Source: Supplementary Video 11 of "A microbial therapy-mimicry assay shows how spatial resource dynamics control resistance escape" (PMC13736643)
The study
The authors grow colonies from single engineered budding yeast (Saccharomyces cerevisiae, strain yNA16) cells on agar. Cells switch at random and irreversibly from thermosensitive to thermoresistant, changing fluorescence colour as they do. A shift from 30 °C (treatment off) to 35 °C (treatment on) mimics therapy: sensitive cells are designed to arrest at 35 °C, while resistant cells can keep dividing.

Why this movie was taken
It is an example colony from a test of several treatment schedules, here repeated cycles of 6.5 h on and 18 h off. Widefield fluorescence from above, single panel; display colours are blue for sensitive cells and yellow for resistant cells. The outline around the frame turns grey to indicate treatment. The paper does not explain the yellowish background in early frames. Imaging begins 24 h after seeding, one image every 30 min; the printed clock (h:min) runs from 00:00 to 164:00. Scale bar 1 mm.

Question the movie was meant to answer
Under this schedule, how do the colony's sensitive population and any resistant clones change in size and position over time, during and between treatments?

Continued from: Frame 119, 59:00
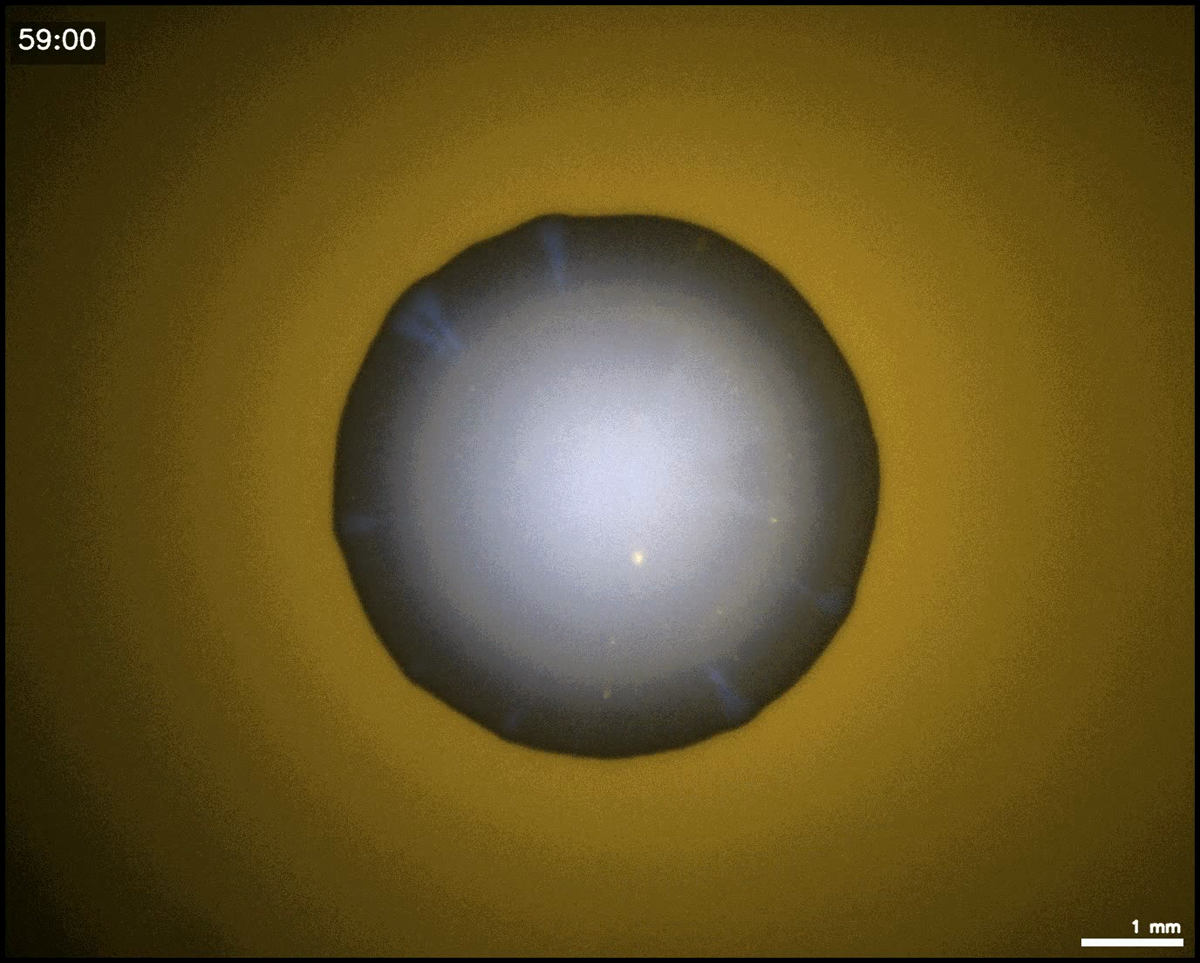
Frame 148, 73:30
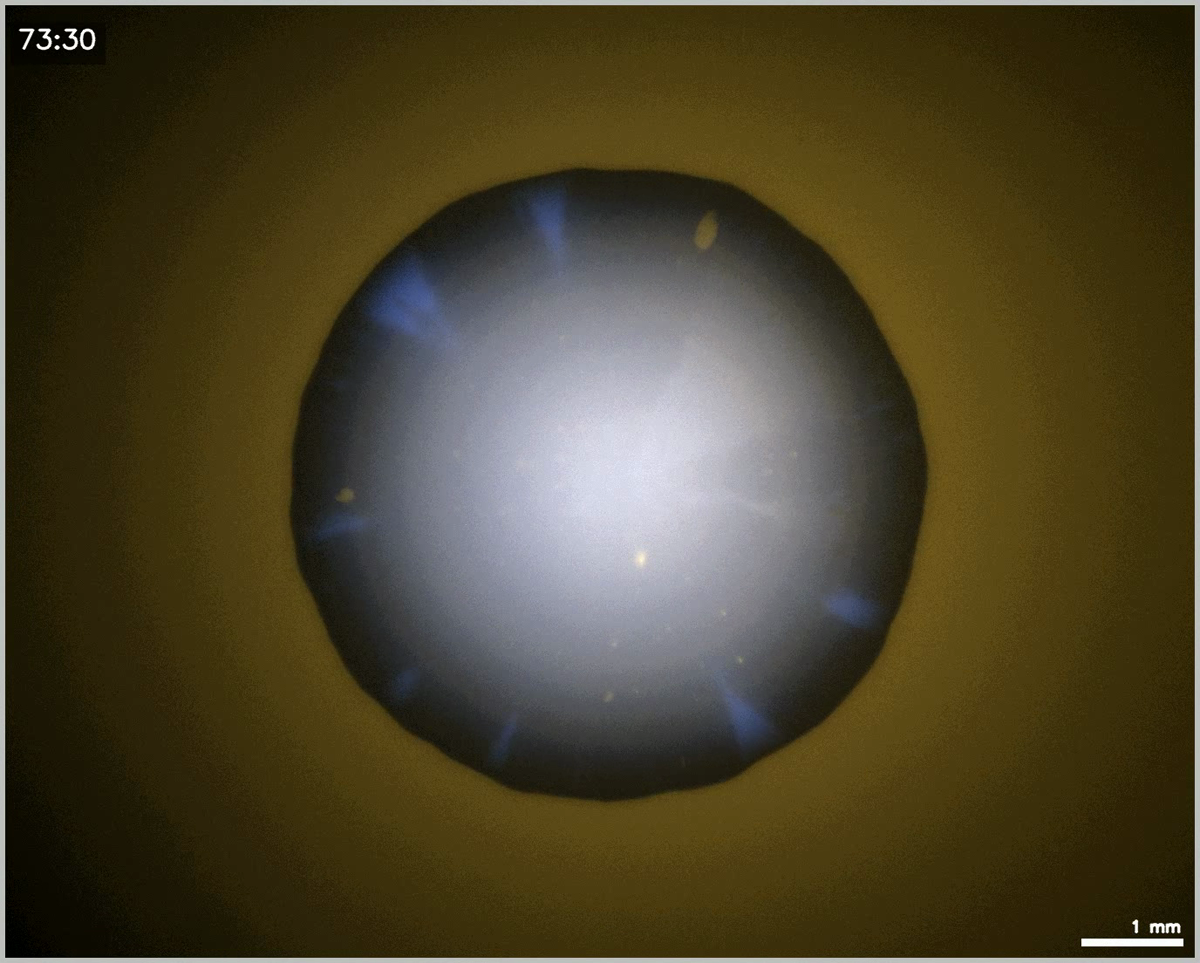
The sensitive cells have completed a second recovery and re-enclosed their most threatening rival. Radial advance rises from about 15 µm per hour around 60:00 to just over 40 between 67:00 and 71:00, bringing the colony to about 6.3 mm. The third treatment began at 67:00; after about 4 h its effect shows, and the front falls to roughly 33 µm per hour by 73:30, a partial slowdown rather than a stop.

The faint clone that sat about 0.1 mm inside the rim at 59:00 probably still shared fresh nutrients there, since it grows into a radial streak 0.3–0.4 mm long. Much of that growth comes before 68:30, during the stall and early recovery; afterwards it lengthens only slowly as the rim pulls about 0.35 mm ahead. A second clone, first faint around 62:00 and now nearly 0.2 mm wide, lies almost 0.5 mm behind the rim. Resistance thus arrives with poor timing: sensitive neighbours regain the front before heat stops them again. A slower-growing resistant state could contribute, but is unproven here.

The strong sensitive-signal streaks broaden outward into wedges, favouring expanding lineages over seams.

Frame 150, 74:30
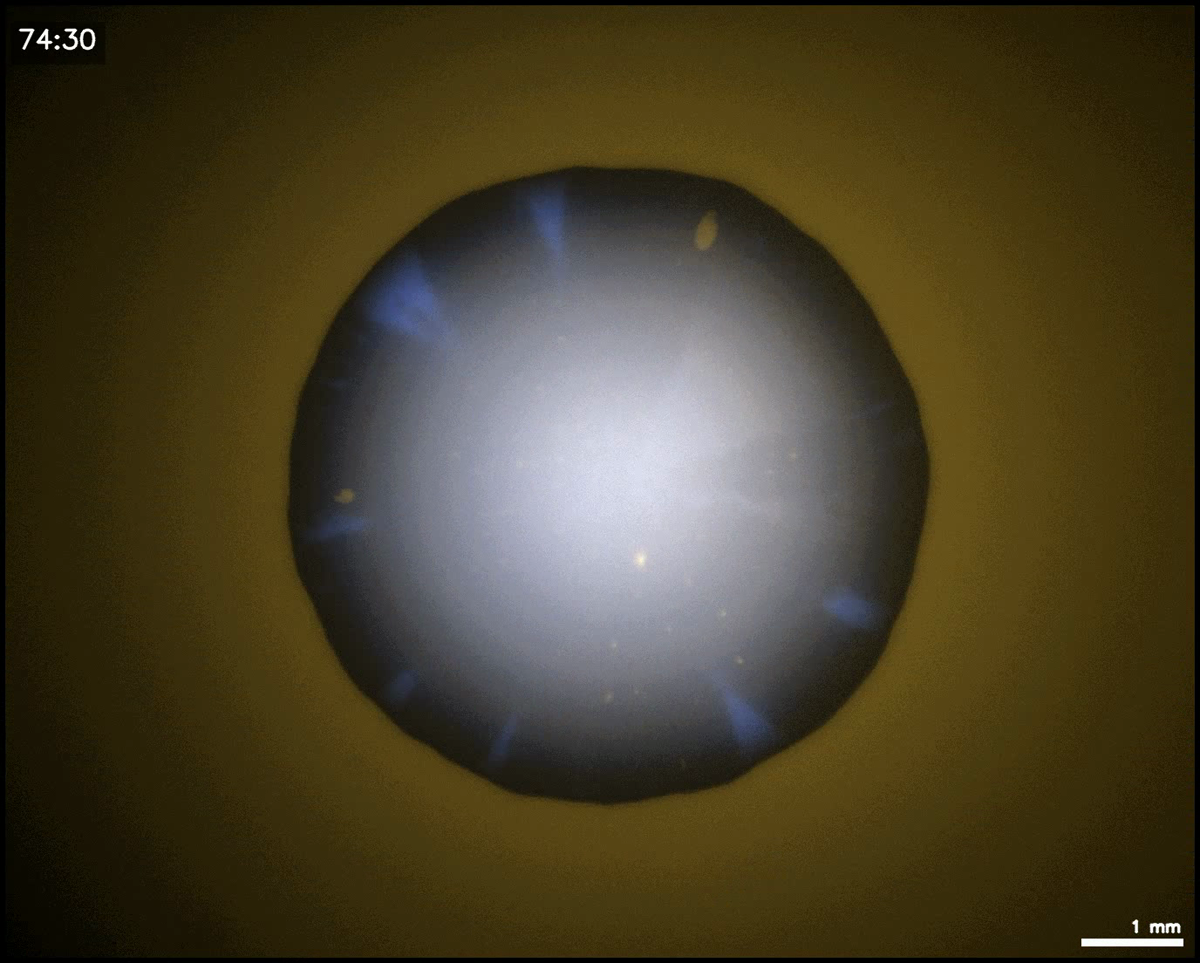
The sensitive cells have just entered their third break, and their front appears to be slowing. The rim advances about 20–25 µm in this hour, against 40 or more per hour near 70:00, leaving the colony about 6.3 mm across. That step is close to the measurement limit, but a slowdown would fit the late arrest seen after both earlier pulses. Cooling would not be expected to restart division at once, because the thermosensitive function probably takes hours to return.

The resistant clones gain nothing visible as treatment ends. The radial streak keeps its length, with its outer tip about 0.3 mm behind the rim, and the rounder clone also holds its size and place. A very faint speck, possibly another resistant clone, lies at a similar depth elsewhere along the rim. If the front stalls again, these near-rim lineages are best placed to exploit it; the older interior ones probably remain limited by nutrients and crowding.

The diffuse resistant-channel signal flares at 74:00 over colony and agar alike, so it reports imaging conditions rather than resistant growth.

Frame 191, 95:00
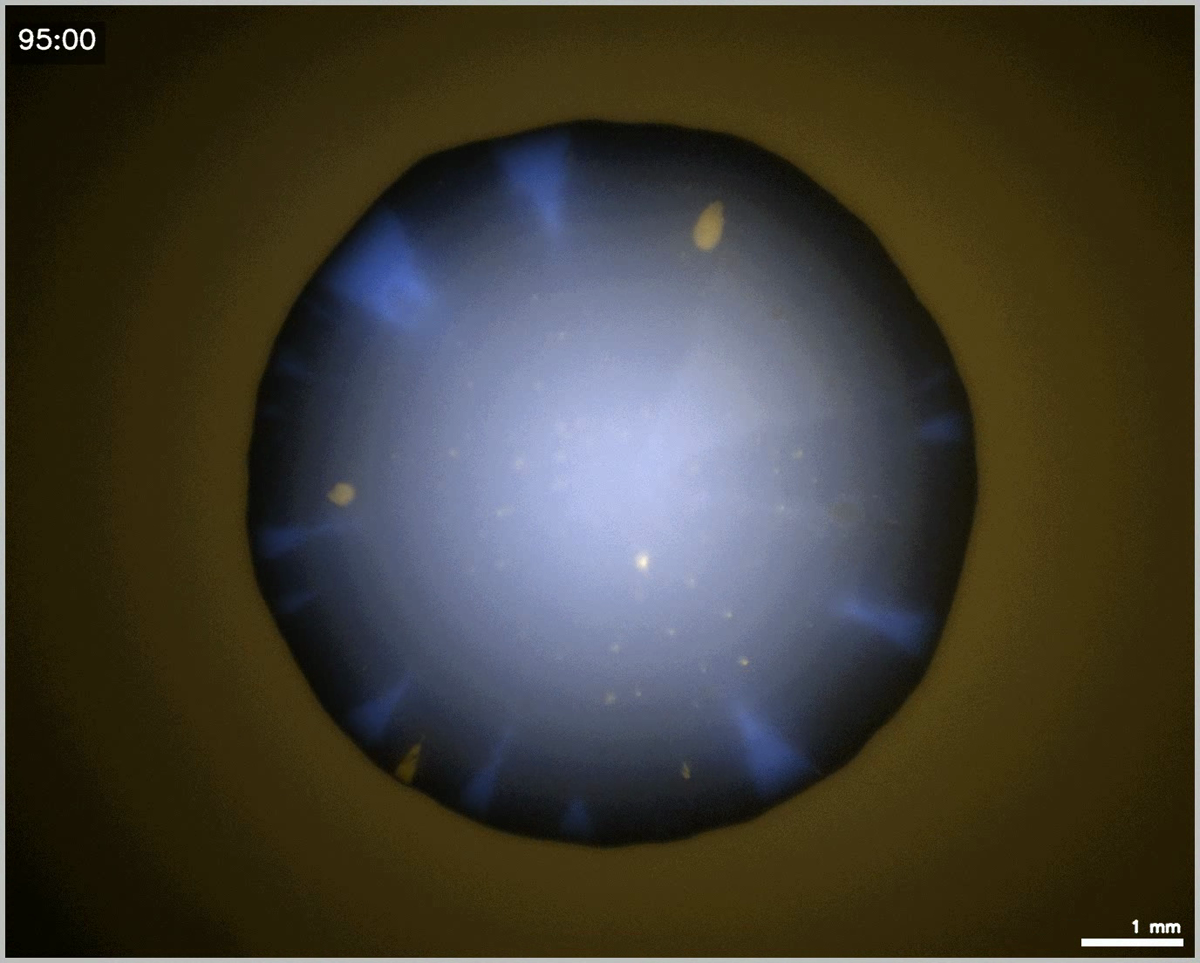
The sensitive cells are recovering a third time, but one resistant lineage has now kept pace. The front creeps at roughly 15 µm per hour until about 85:00, then quickens to nearly 40 by 93:00–95:00, leaving the colony 7.3 mm across. The fourth treatment began at 91:30 and has not yet visibly slowed it.

The new resistant clone is first visible around 83:00, within about 0.1 mm of the stalled rim. It lengthens outward into a 0.4 mm streak that still reaches the edge, so it probably arose or was exposed among the few well-fed cells restarting there.

The older near-rim clones do not exploit the stall enough to reach the front. The large streak lengthens by only about 0.1 mm and thickens, nearly doubling its area, and the rounder clone widens from about 0.2 to 0.27 mm, so their cells are still multiplying; yet the streak's gap from the rim roughly doubles to 0.7 mm. A start even 0.3–0.4 mm behind the front seems too far to catch up.

New streaks of strong sensitive signal also start at the rim, one beneath a bulge, supporting uneven restart by a few lineages.

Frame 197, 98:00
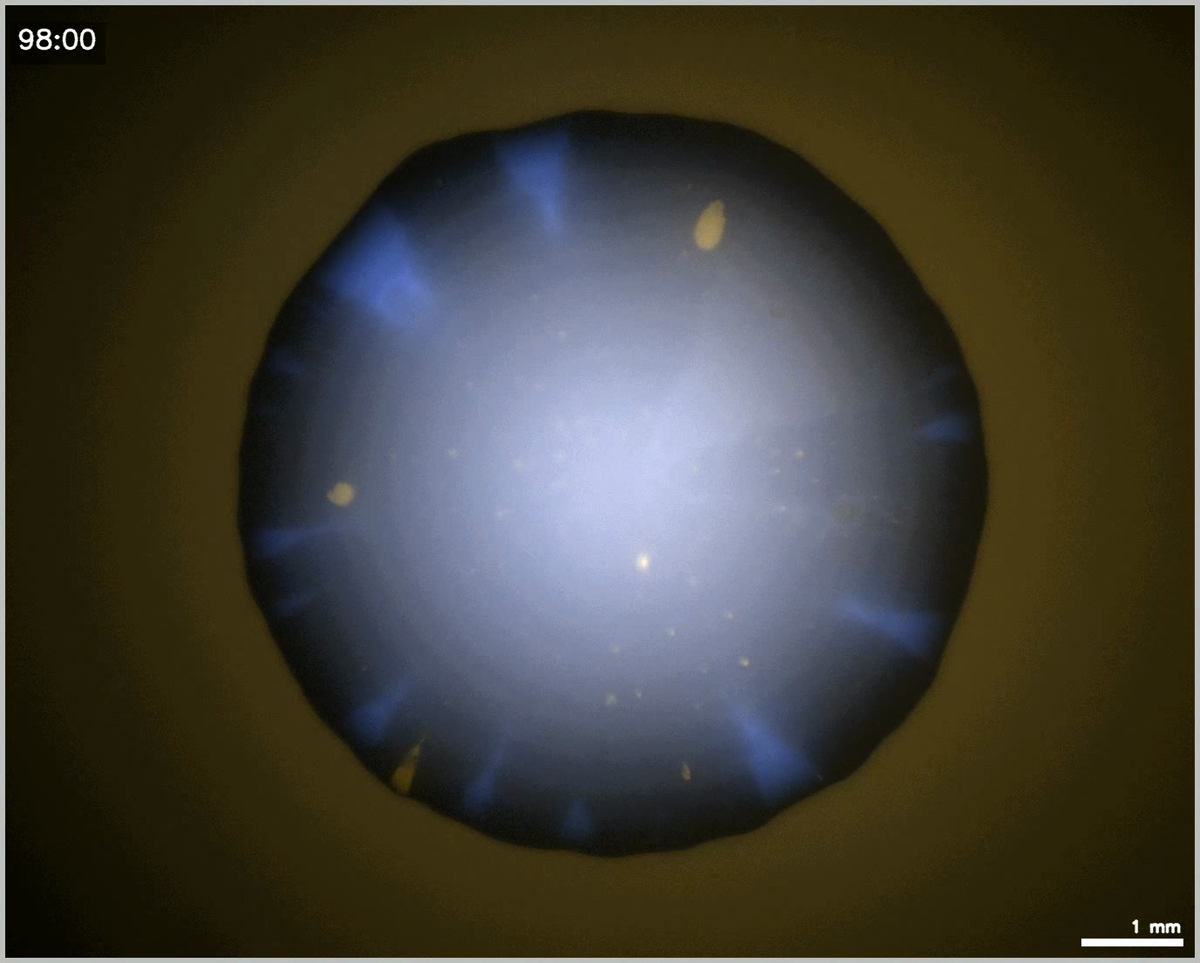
The sensitive cells still drive the front late in the fourth treatment, but the heat is beginning to tell. The rim advances about 0.1 mm in these 3 h, falling from roughly 38 µm per hour just before to 29 by the end, and the colony reaches about 7.5 mm across. The border stays grey, so with a 6.5 h pulse the break should be very near. The partial slowdown some hours into heat matches earlier cycles, where most of the stall still came after cooling, probably because the cells lose the thermosensitive function gradually.

The resistant clone at the rim is the only one clearly gaining. Including its thin inner tail it lengthens to nearly 0.6 mm, and it broadens at its outer end, still reaching the edge, as expected if its cells keep dividing on fresh nutrients. It hardly bulges ahead yet, by only a few hundredths of a millimetre, probably because its sensitive neighbours have not stopped. The coming stall will test whether it can spread sideways.

The large older streak and the rounder clone do not measurably grow in this interval, and the streak's gap from the rim widens to about 0.8 mm, consistent with position limiting them even in heat.

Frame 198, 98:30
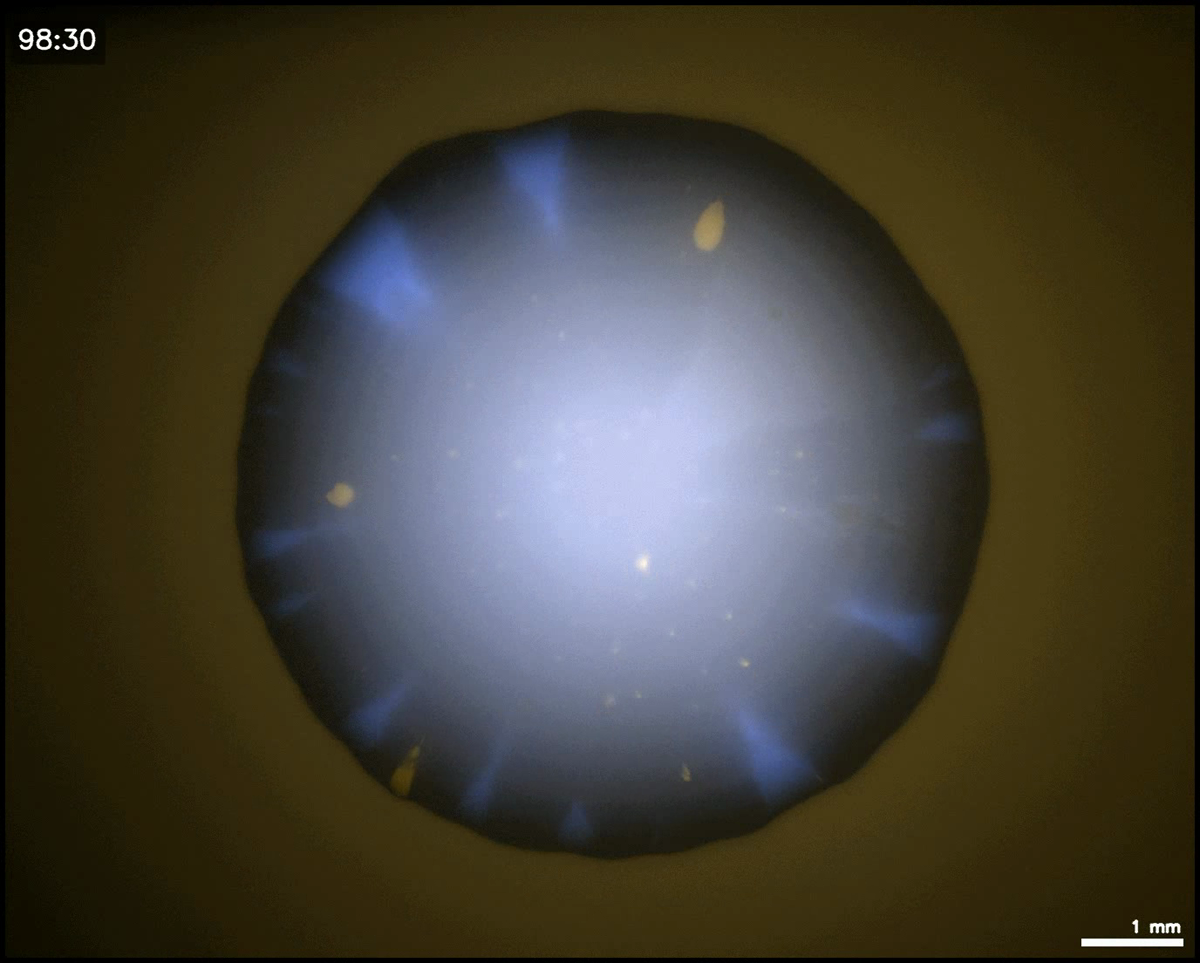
The sensitive cells have just entered their fourth break, since the grey border is gone, but cooling has not yet visibly changed their behaviour. The rim moves out by at most about 20 µm in this half hour, leaving the colony about 7.4 mm across. A step that small cannot separate continued growth from an early slowdown. The three earlier breaks began the same way, with most of the stall still to come, so the heat's main effect on the front probably lies ahead, during the nominally permissive hours.

The resistant clone at the rim stays about 0.6 mm long, still reaches the edge and does not bulge or widen measurably. Its sensitive neighbours therefore still flank it, and whether it can spread sideways once they stall remains untested. The older streak and the rounder clone are unchanged, as expected for lineages already left behind the growing rim.

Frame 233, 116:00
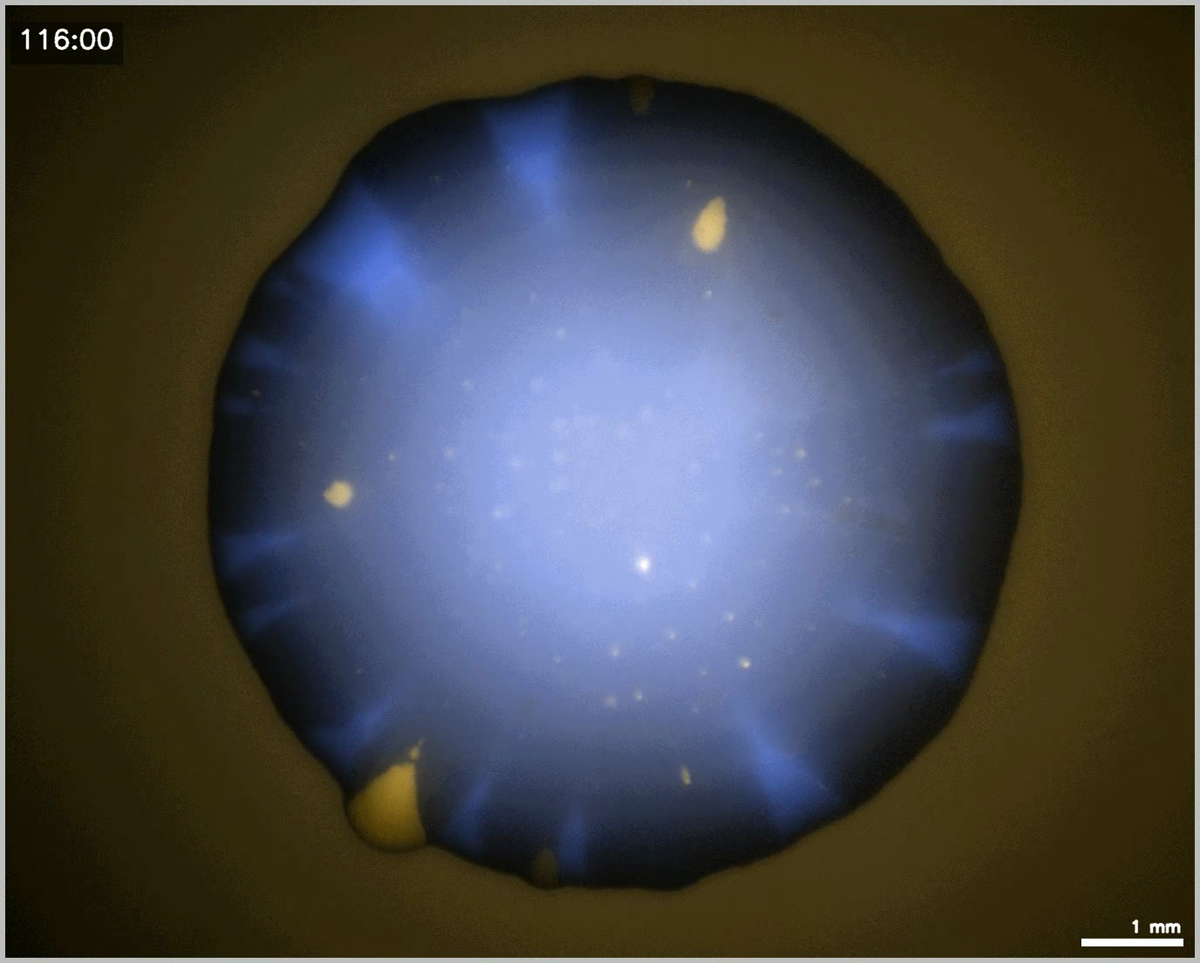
The resistant clone at the rim has escaped confinement: while its sensitive neighbours stall, it keeps growing into the space they fail to occupy. The sensitive front slows to about 10 µm per hour just after cooling, then recovers gradually to about 25 by 116:00, leaving the colony about 8.2 mm across. Across the whole interval, the resistant edge averages roughly 33 µm per hour, against about 18 for the sensitive radius. The clone's slight bulge becomes a clear protrusion between about 101:00 and 104:00, and it widens from about 0.2 to 0.75 mm, becoming a lobe some 0.3 mm ahead of its flanks. Its pace resembles that before the stall, so release from competition explains this better than faster resistant division.

Two fainter resistant clones become visible at the rim from about 103:00, deep in the stall, and both still reach the edge at 116:00. The older streak and the rounder clone enlarge only slightly, and the streak now lies about 1.1 mm inside the rim, so resistance seems to pay mainly at the front. The fifth treatment, just starting at 116:00, finds three resistant clones already there.

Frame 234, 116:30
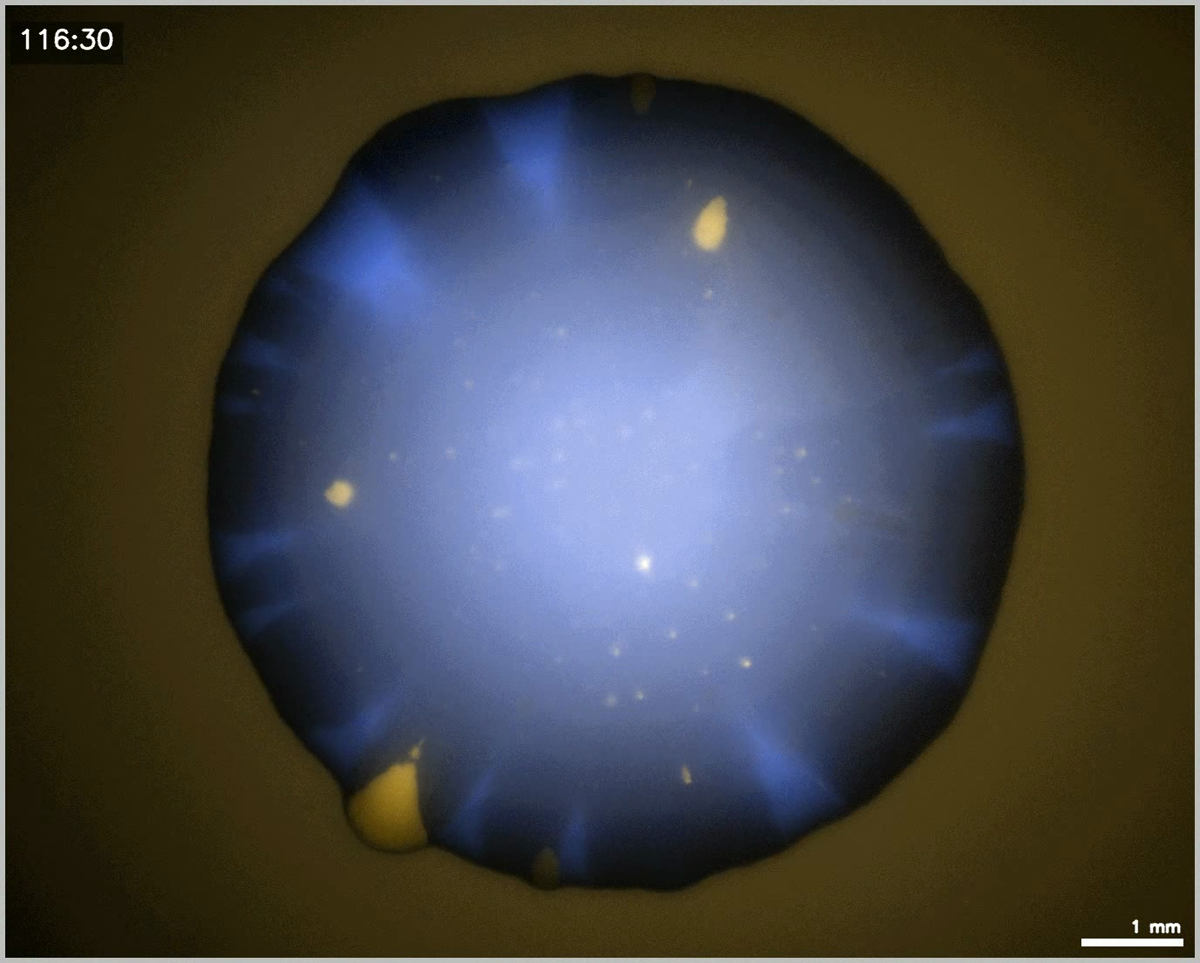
The sensitive cells have only just entered the fifth treatment, half an hour into the heat, and their front shows no arrest. The rim moves out by only about 10–20 µm in this half hour, close to the measurement limit but compatible with the roughly 25 µm per hour reached before. That fits the earlier cycles, in which sensitive cells kept advancing through much of the heat and stalled mostly after cooling, probably because the thermosensitive function is lost gradually.

The resistant lobe still protrudes and advances no measurably faster than its neighbours over so short a step. The two fainter rim clones still reach the edge without bulging, and the interior clones hold their size and place. Heat has therefore not yet had time to separate the two cell types; the lobe's advantage should grow if the sensitive rim stalls again.

